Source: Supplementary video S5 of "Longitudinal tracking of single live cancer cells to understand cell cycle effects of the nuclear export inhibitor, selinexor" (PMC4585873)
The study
The authors follow single human HT1080 fibrosarcoma cells carrying FUCCI cell cycle reporters by time-lapse microscopy, to relate drug treatment to cell cycle stage and cell fate.

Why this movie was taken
It belongs to the tests of the reporters with well-characterised drugs, done before selinexor. The cells are given 20 µM RO-3306, a CDK1 inhibitor. Red is mKO2-hCdt1 (G1-phase), green is mAG-hGeminin (S-phase, G2-phase and mitosis until anaphase), and both together (yellow) mark early S-phase. Fluorescence is overlaid on a grey transmitted-light image. Single panel; the representative cell is at the centre and is red at the start. The printed clock runs from 0 h to 33 h over 403 frames, about 5 min per frame. The supplement implies 10 min for S5 and gives 5 min for S4 (aphidicolin, a DNA polymerase inhibitor), so the drug is not fully certain. No scale given.

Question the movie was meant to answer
How do the reporter colours and the state of the central cell change over time under the drug, if at all?

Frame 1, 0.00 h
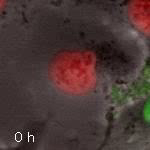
The central HT1080 cell is in G1: its nucleus is filled with the mKO2-hCdt1 reporter and shows no obvious mAG-hGeminin. The two reporters are degradation targets, so they report which ubiquitin ligase is active. In G1, APC/C-Cdh1 destroys Geminin while the Cdt1 fragment accumulates. At S-phase entry APC/C-Cdh1 shuts off and Geminin builds up, while SCF-Skp2 removes Cdt1, so both overlap briefly in early S. Geminin then normally persists through G2 until the APC/C destroys it at anaphase.

The population is asynchronous, since another Cdt1-positive nucleus lies beside a neighbour carrying Geminin. That neighbour's weaker, patchy signal outside its bright body may be cytoplasmic reporter, but its state is unclear. The central cell is spread flat, with an intact, interphase nucleus indented on the side facing a dark, granular region, probably crowded organelles.

The experiment asks how far this cell can go. CDK1 drives mitotic entry, so RO-3306 should let it replicate DNA, swap Cdt1 for Geminin and then stall in G2 without rounding up. If the drug is actually aphidicolin, replication itself should stall, with the cell held in S-phase. Nothing yet shows a drug effect; how long G1 has already lasted is unknown.

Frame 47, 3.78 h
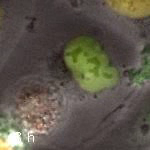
The central cell crosses from G1 into S-phase, so the drug has not blocked this transition. Geminin becomes apparent in its nucleus between about 1.2 and 1.9 h while Cdt1 starts to fall after about 2 h, and at 3.78 h both reporters still overlap: Geminin is now the stronger, but roughly two fifths of the peak Cdt1 signal remains. APC/C-Cdh1 has therefore shut off, probably through rising CDK2 activity and Emi1, and SCF-Skp2 is partway through clearing the Cdt1 fragment. The neighbouring nucleus makes the same switch slightly later and still carries both reporters.

Because these reporters follow ubiquitin ligases rather than DNA synthesis, this fits either drug: CDK1 inhibition should spare S-phase entry, and aphidicolin-stalled cells could also accumulate Geminin.

The nucleus stays in interphase but turns about 60° as a unit, lobe and probable nucleoli together. The granular organelle region meanwhile leaves its first side and re-forms on the opposite side of the nucleus, so local organelle crowding is unlikely to be maintaining the indentation. A rounded, granular body now lies beside the cell, perhaps a dying neighbour, but its fate is unclear.

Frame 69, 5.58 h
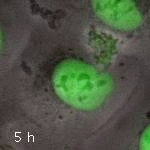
The central cell finishes removing its Cdt1 reporter and leaves the early-S overlap: Cdt1 drops from about two fifths of its peak at the start to a last trace that fades by about 5 h, while nuclear Geminin keeps rising to 5.58 h. Cdt1 destruction is therefore working and APC/C-Cdh1 remains off. The neighbour reaches nearly the same state a little under an hour later, so both cells pass this step under the drug. This still does not separate the two candidate drugs, because neither reporter measures DNA synthesis.

The nucleus remains in interphase. Geminin is weaker in several irregular patches, probably nucleoli, which keep their arrangement as the nucleus stops its earlier turn at about 4.4 h, swings back by nearly 40° and becomes rounder; their persistence argues against mitotic entry.

The rounded granular body is gone within 5 min, by 3.86 h, so it was probably a loosely attached dying cell. The patchy Geminin-channel material travels to the nuclear notch as a discrete clump without a visible nucleus, so it is more likely autofluorescent debris or a cell fragment than the neighbour's cytoplasm suggested earlier.

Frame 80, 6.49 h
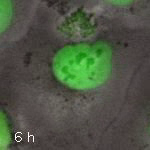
The central cell stays in its Geminin-only state, with APC/C-Cdh1 off and no Cdt1 returning. Only about an hour and a half has passed since its last Cdt1 trace, so it could still be replicating, and nothing yet suggests an arrest or separates the two candidate drugs.

Its nucleus remains in interphase but turns gradually: the side lobe and the probable nucleoli swing round together, keeping their arrangement. The nucleus therefore rotates nearly as a unit, probably through dynein and microtubules or actin pulling on its envelope, although rotation of the whole cell could contribute. The notch narrows to a shallow crease as the granular clump withdraws, so the clump may have pressed it open, but the lobe persists without contact. The clump reshapes while moving, so a cell fragment or vesicle cluster remains possible.

Another neighbour comes into view carrying both reporters and appears mostly Geminin-positive by 6.3 to 6.5 h, so it too is probably leaving early S under the drug.

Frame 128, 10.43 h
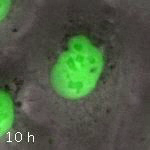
The central cell holds its Geminin-only interphase state, so APC/C-Cdh1 has now been off for roughly 9 h. The persistent probable nucleoli and smooth nuclear border show no mitotic entry. Late S or G2 is plausible, but this delay is not yet long enough to call an arrest or to separate the two drugs. The visible neighbours also stay Geminin-positive.

The nucleus turns little until about 9.1 h, then swings by roughly 50° by 10.43 h, most of it at about 55° per hour, carrying its lobe and nucleoli together without becoming clearly more elongated. Cytoskeletal forces are probably moving it and deforming it locally. The lobe becomes a necked bulge around one nucleolus, and its notch deepens while the granular clump stays clear of it. This weakens my earlier idea that the clump pressed the notch open; local lamina weakness or cytoskeletal constriction is more likely.

The probable nucleoli lose their fine branches and round up into fewer, more compact bodies by about 8 h. Nucleolar fusion during interphase or reduced ribosomal RNA synthesis could produce this. One looks ring-like from about 7.5 h, perhaps because of an internal cavity, though focus could contribute.

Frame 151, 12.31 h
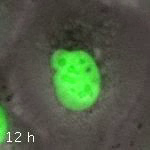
The central cell remains in its Geminin-only interphase state, now roughly 10.5 h after APC/C-Cdh1 shut off, and it shows no rounding or nuclear breakdown. Its nuclear Geminin looks brighter by 12.31 h, which fits continued synthesis without APC/C-driven destruction, but part of the signal now reaches the display ceiling, so further rises will be hidden. The paper's cell followed from one mitosis to the next rounds up about 9.5 h after Geminin becomes visible, and a KPT-301-treated cell that divides takes about 10.5 h. This cell is therefore only just overdue; arrest is still unproven and the drug unresolved.

Dark granules gather beside the lobed end from about 11.1 h and form a denser cluster by 11.3 to 11.7 h. The nucleus then turns, faster after about 11.7 h, carrying its lobe and nucleoli round together, and its border facing the cluster becomes flat to slightly concave by 12.31 h. The granules are probably vesicles and other organelles drawn toward the centrosome by dynein, which could press on or turn the nucleus. Crowding may therefore shape this new face, while the older side notch persists apart from the cluster and needs another cause.

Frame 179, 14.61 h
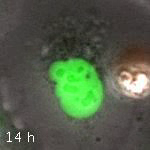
The central cell still holds its Geminin-only interphase state, about 13 h after APC/C-Cdh1 shut off. That is longer than the roughly 9.5 and 10.5 h from Geminin appearance to mitosis in the paper's two cells followed through division, so a delay is becoming likely. Its probable nucleoli stay distinct and keep their arrangement. In mitosis, Cdk1/cyclin B represses RNA polymerase I transcription and nucleoli disassemble (PMC4449194), so mitosis has not begun. Either drug could still explain this.

The nucleus turns another 10 to 15° by about 12.8 h and then only rocks, by up to about 14° each way, while its lobe keeps its nucleolus and side notch. Its border facing the organelle cluster bulges outward by 12.72 h, dips briefly around 13.5 h, then rounds out again while the granules stay close and spread more widely. This weakens my suggestion that crowding shaped that face; fluctuating cytoskeletal forces are an alternative.

Rounded, refractile bodies visit twice. One lies beside and then over the nucleus at 13.22 to 13.30 h and is gone by 13.38 h, leaving the nucleus unchanged; another with bright clumps appears beside the cell at 14.61 h. They are probably loose dying cells drifting past, since the central cell remains flat.

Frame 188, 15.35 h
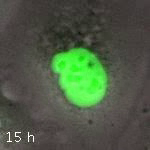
The central cell stays in the same Geminin-only interphase state, now nearly 14 h after APC/C-Cdh1 shut off, and no Cdt1 returns. Its lobed nucleus and probable nucleoli keep their arrangement, and the organelle cluster stays beside the same end. The delay lengthens without any sign of mitotic entry, but that still cannot tell a G2 block from stalled replication.

The rounded body beside the cell at 14.61 h is gone by 14.78 h. Two more refractile, clumpy bodies pass close by or over the cell, at 14.86 and 15.27 h, and each is gone by the next view. They are therefore floating or barely attached and probably come from dying cells elsewhere in the culture, although live rounded cells that have detached are possible. The one at 14.86 h carries some Geminin-channel signal, but autofluorescence could produce this. These visitors leave the central nucleus undisturbed, so they say nothing about its own fate.

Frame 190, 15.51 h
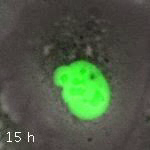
The central cell stays in its Geminin-only interphase state, about 14 h after APC/C-Cdh1 shut off. Ten minutes is too short to add much to the case for a delay, and neither candidate drug gains support.

The nucleus and the organelle cluster shift together in the same direction, and nearby debris and the neighbour's edge also move that way. Much of this is therefore probably field drift rather than nuclear migration. The nucleus keeps its lobe, notch and nucleolar pattern without clear rotation, so the forces that swung it round earlier are now weak or balanced.

One small spot near the organelle-facing end is darker than the probable nucleoli and becomes more compact by 15.51 h, while travelling with the nucleus. It could be a dense granule lying above or below the nucleus or a small pit in the envelope, rather than another nucleolus. The cell remains flat, with no sign of mitosis or death.

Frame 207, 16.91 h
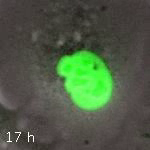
The central cell keeps its Geminin-only interphase state, now about 15 h after APC/C-Cdh1 shut off, so a drug-induced delay grows more likely. Its probable nucleoli and nuclear border persist, and it shows no rounding or returning Cdt1. A G2 block and stalled replication both still fit.

The nucleus and the granular organelle cluster advance together toward the cluster's side while the dark debris beyond the opposite end does not follow. This movement is therefore probably repositioning of the cell interior or slow migration, more than field drift. The nucleus could be pulled through its links to the centrosome and microtubules or pushed by actin.

The crease between lobe and organelle-facing end shallows around 16.0 to 16.4 h as the nucleus tips slightly, then sharpens again by 16.9 h, which fits fluctuating cytoskeletal load on a flexible envelope. The small dark spot keeps its place through this motion, favouring an envelope pit or an attached granule over loose overlying debris.

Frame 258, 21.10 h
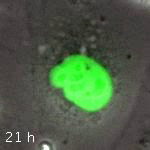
The central cell is now probably arrested rather than just slow: APC/C-Cdh1 has been off for about 19 h, roughly twice the interval from Geminin appearance to mitosis in the paper's cells followed through division. Its nucleus stays filled with Geminin, no Cdt1 returns, and the intact border and persistent probable nucleoli show no mitotic entry. Blocked CDK1 activation in G2 would explain this, but so would stalled replication with a checkpoint holding CDK1 off.

The nucleus is held but not locked in place. It turns back by about 17° until about 18 h, then swings the other way by more than 35° by 21.10 h, carrying lobe, nucleoli and small dark spot together. The reversal suggests shifting cytoskeletal pulls, probably from dynein or actin, rather than steady torque. The lobe's side notch shallows, then deepens on the return swing, so the envelope still deforms under load.

Bright, clumpy or rounded bodies, some with Geminin-channel signal, cluster around the cell from 18.31 to about 18.96 h, one staying nearly in place for some 20 min, and another passes at 19.70 h. They are probably loose dying or detached cells, while the central cell stays flat.

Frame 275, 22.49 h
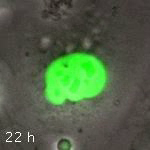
The central cell remains in its probable arrest, with Geminin filling the nucleus about 20.5 h after APC/C-Cdh1 shut off. Distinct probable nucleoli, a smooth border and flat spreading show no mitotic entry, and the drug ambiguity remains.

Its nucleus turns fairly steadily in one direction by roughly 50° in 1.4 h, carrying lobe, nucleoli and small dark spot round together. Two bright vesicle-like granules beside it barely shift, so the nucleus is turning within the cytoplasm; this argues against my earlier alternative of whole-cell rotation. Dynein pulling along microtubules could supply such torque, but actin remains possible; in glioma cells the balance between dynein and actomyosin in moving the nucleus differs between lines (PMC3972233). The dark spot's continued co-rotation again favours an envelope pit or attached granule.

The crease on the lobe's organelle-facing side flattens progressively while the opposite notch stays sharp, so the envelope deforms unevenly, perhaps from local lamina weakness or shifting load. Passing rounded bodies, some with Geminin-channel signal, are probably loose dying or detached cells.

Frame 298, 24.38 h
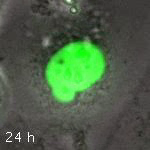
The central cell remains probably arrested, about 22.5 h after APC/C-Cdh1 shut off: Geminin still fills an intact nucleus, and the persistent probable nucleoli and flat shape show no mitotic entry. A brief paling at 23.72 h affects the background too, so it is an exposure effect, not Cdt1 returning. G2 block and stalled replication both still fit.

The nucleus now turns only about 25° in 1.9 h, far slower than before, again carrying its lobe, dark spot and nucleoli together. It also moves toward the organelle cluster, mostly after 24.05 h, and reaches one bright granule while its partner shifts much less. Dynein pulling toward the centrosome is a plausible cause, though actin could push from the other side. The lobe's sharp notch opens into a wider angle, so the constriction relaxes without the lobe being absorbed.

Two Geminin-channel bodies linger nearby for about an hour, and small Cdt1-channel bodies appear near the cell at 22.66, 23.72 and 23.81 h; they are probably dying cells or their fragments.

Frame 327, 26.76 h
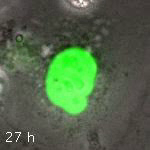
The central cell remains probably arrested, about 25 h after APC/C-Cdh1 shut off: Geminin still fills an intact nucleus containing the same probable nucleoli, with no returning Cdt1 and no rounding. Longer waiting still cannot separate a G2 block from stalled replication.

Its nucleus keeps turning, by roughly 35° in 2.4 h, with lobe, nucleoli and dark spot going round together. The two bright granules at its organelle-facing end move in parallel with the nucleus but do not orbit it, so torque acts on the nucleus within the cytoplasm, probably through dynein or actin. The nucleus keeps nearly the same proportions while the lobe's notch becomes shallower after about 25.6 h, so the deformation is local to the lobe rather than a stretching of the whole nucleus. The dark spot is smaller by 26.76 h; a relaxing pit is possible, but so is a focus change.

A hazy, patchy Geminin-channel patch approaches from 25.20 h without a defined nucleus, probably a dying cell's remnant or autofluorescent debris. The rounded bodies at 24.46 to 24.54, 26.35 and 26.76 h are again probably loose cells.

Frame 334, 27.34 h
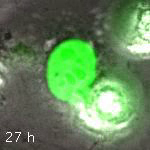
The central cell remains probably arrested, about 25.5 h after APC/C-Cdh1 shut off: its nuclear body is still filled with Geminin, the probable nucleoli keep their pattern and no Cdt1 returns. This half hour adds nothing to the choice between a G2 block and stalled replication.

Two refractile, rounded bodies arrive between 27.17 and 27.25 h, and one lies against and partly over the nuclear lobe by 27.34 h. The lobe was intact just before, so it is probably hidden rather than lost, and the flat cell has not itself rounded up. Strong Geminin-channel signal in both bodies suggests detached cells that lost adhesion with APC/C off, whether dying or still alive, although autofluorescence could contribute.

The nucleus turns by a little under 10°. It also shifts slightly, but nearby debris and a bright cytoplasmic granule shift by about the same distance, so field drift explains most of this rather than nuclear migration. The lobe's side notch sharpens again by 27.17 to 27.25 h, showing its envelope still deforms reversibly.

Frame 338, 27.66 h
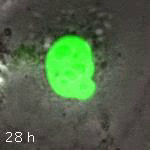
The central cell is still probably arrested, about 26 h after APC/C-Cdh1 shut off. Geminin fills an intact interphase nucleus with the same probable nucleoli and no Cdt1 returns, so the choice between a G2 block and stalled replication stays open.

The nuclear lobe is back in view by 27.42 h with its own nucleolus, confirming that the rounded body only hid it. Both rounded bodies had gone within about 5 min, and another Geminin-channel body appears near the cell only at 27.50 h. None was therefore firmly attached, and the central cell stays flat, so these visits are not its own rounding or death. The hazy Geminin-channel patch moves little over these minutes, but it has already wandered around the cell since about 25.9 h, so it is slow-moving debris or a cell remnant rather than an anchored structure.

The nucleus turns by 10 to 15° while shifting slightly toward the organelle cluster, and lobe and nucleoli swing together. The lobe's side notch stays sharp while the crease opposite flattens, so cytoskeletal load probably still deforms the envelope unevenly.

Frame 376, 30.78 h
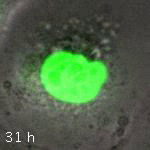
The central cell remains probably arrested, about 29 h after APC/C-Cdh1 shut off. Geminin still fills an intact interphase nucleus, no Cdt1 returns and the cell stays flat, so a G2 block and stalled replication both remain possible.

Its nucleus turns by roughly 60 to 70°, slowly at first and faster after about 28.7 h, carrying lobe and larger probable nucleoli together. The organelle cluster does not go round with it, so torque again acts on the nucleus within the cytoplasm, probably from dynein or actin. The turn brings the notch to face the cluster, and a bright granule lies at its mouth by 30.78 h. The notch predates this contact, so the granule did not create it. The nucleus also backs away slightly from the cluster, dark granules occupy the vacated space, and a second shallow dent forms on that border, probably under local cytoskeletal load.

The hazy Geminin-channel patch keeps wandering and approaches the nucleus, as loose material would.

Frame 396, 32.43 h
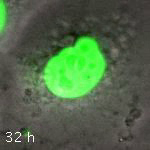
The central cell remains probably arrested, about 30.5 h after APC/C-Cdh1 shut off. Geminin fills an intact interphase nucleus, its probable nucleoli stay distinct, and no Cdt1 returns. It has neither divided, rounded nor died, but a G2 block and stalled replication both still fit. A Geminin-positive neighbour re-enters view without obvious Cdt1, although its history is unknown.

The nucleus turns another 48° or so, carrying lobe and nucleoli together. Its lobe swings past the bright granule that lay at the notch, and the granule then holds its place beside it, so that contact was only passing. From about 31.85 h the lobe protrudes further into the organelle cluster while the second dent shallows. Dynein pulling toward the centrosome could draw out a weak patch of lamina, though actin squeezing remains possible. The small dark spot becomes clear again at the same place relative to lobe and nucleoli as before, so it is probably the earlier structure and is fixed to the nucleus.

A pale patch develops from about 31 h at the end opposite the lobe, next to the hazy Geminin-channel material, which may be sliding over or under the nucleus. A refractile body hides the lobe at 31.11 h only, and one with Cdt1-channel signal passes at 31.85 h; both are probably loose cells.

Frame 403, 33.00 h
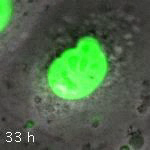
The central cell ends the movie in its probable arrest, about 31 h after APC/C-Cdh1 shut off. Geminin still fills an intact interphase nucleus with the same probable nucleoli, and the cell stays flat. Over 33 h it made one reporter switch, from Cdt1 through overlap to Geminin, then neither divided nor died. That is what blocked CDK1 would produce, but the reporters alone never excluded stalled replication.

The nucleus turns very little now, so torque on it is weak or balanced. Its envelope still deforms: the second dent, beside dark granules, sharpens again from about 32.67 h, reversing its recent shallowing and fitting fluctuating cytoskeletal load. The small dark spot looks slit-like by 32.84 h, as it briefly did near 32.2 h, perhaps a pit stretching into a fold, though focus could contribute.

The pale patch at the end opposite the lobe, already present, brightens further by about 32.75 h as the hazy Geminin-channel material beside it fades. That fits this material lying over or under the nucleus; so local a signal, which brightens the transmitted-light image too, is not Cdt1 returning.

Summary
The FUCCI reporters read out two ubiquitin ligases that alternate through the cell cycle (PMC10958192). In G1, APC/C-Cdh1 destroys Geminin while the Cdt1 fragment accumulates. At S-phase entry APC/C-Cdh1 shuts off and SCF-Skp2 clears Cdt1.

The central HT1080 cell starts in G1 with a Cdt1-filled nucleus. Geminin becomes apparent at about 1.2 to 1.9 h, the two reporters are about equal near 3.3 h, Cdt1 is still at about two fifths of its peak at 3.8 h, and its last trace fades by about 5 h. The cell then stays Geminin-only until 33 h, about 31 h after APC/C-Cdh1 shut off. The paper's cell followed from one mitosis to the next takes only about 9.5 h from Geminin appearance to rounding, and a dividing KPT-301-treated cell about 10.5 h. This cell stays flat, with an intact nuclear border and distinct probable nucleoli, and neither enters mitosis nor dies. It is therefore probably arrested before mitosis, as blocked CDK1 would produce.

The cell stays mechanically active throughout. Its nucleus first turns nearly 70° one way, until about 4.4 h, then makes about one and a quarter turns the other way by 33 h, with short reversals. The fastest turns, about 55° per hour, come at about 5.3 and 9.6 h, before any arrest could be called. Its lobed envelope deforms reversibly, probably under dynein or actin forces.

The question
The central cell switches once, from Cdt1 through overlap to Geminin, and then holds Geminin in a flat interphase state. The 0 h frame shows G1, and the early frames at about 1.2 to 5 h show the switch. The 12.31, 16.91, 27.34 and 33.00 h frames show Geminin persisting without Cdt1, rounding or division. Whether Geminin keeps rising cannot be read, because from about 12 h much of the nucleus reaches the display ceiling.

The movie answers the descriptive question clearly for this cell. It only partly answers what the drug did: the outcome fits a CDK1 block in G2, but the companion aphidicolin movie shows the same reporter sequence and the same flat, Geminin-only end state to 42 h. The caption names RO-3306; both movies run at about 5 min per frame, so frame interval cannot separate them. RO-3306 raises the share of 4N cells in a leukaemia line, with a few percent re-replicating (PMC4383314), and these reporters cannot show either. There is no DNA measurement or washout here, and one cell cannot show how typical this is.

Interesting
1. The nucleus turns within the cytoplasm, mostly in one direction, while nearby granules do not orbit with it. Dynein or actin may supply unbalanced torque. I am confident of the rotation but not of its cause; it began in G1 and S-phase, so arrest did not start it. Labelling the centrosome and inhibiting dynein, microtubules or actin separately would test this, with untreated cells showing whether arrest matters.

2. One lobe containing a probable nucleolus persists after early S-phase while its notches deepen and relax. A locally weak lamina could explain this. I am fairly sure of the persistence and unsure of the mechanism. Indented nuclei also occur in the paper's dividing cells, so a misshapen nucleus is not itself evidence of a drug effect. Lamin A/C and B1 imaging, with lamin A/C overexpression, would test it.

3. The nucleus expands by roughly 40% in area by about 13 h. Its outline then seems to grow further, but the distances between its nucleoli barely change, so most of that later growth is probably display saturation. Nuclear growth may thus largely stop well before the movie ends. I am moderately sure, because nucleoli could be tethered while the envelope expands. Three-dimensional imaging with a constant nuclear marker, plus DNA content and EdU, would measure true volume and separate G2 arrest from stalled replication.

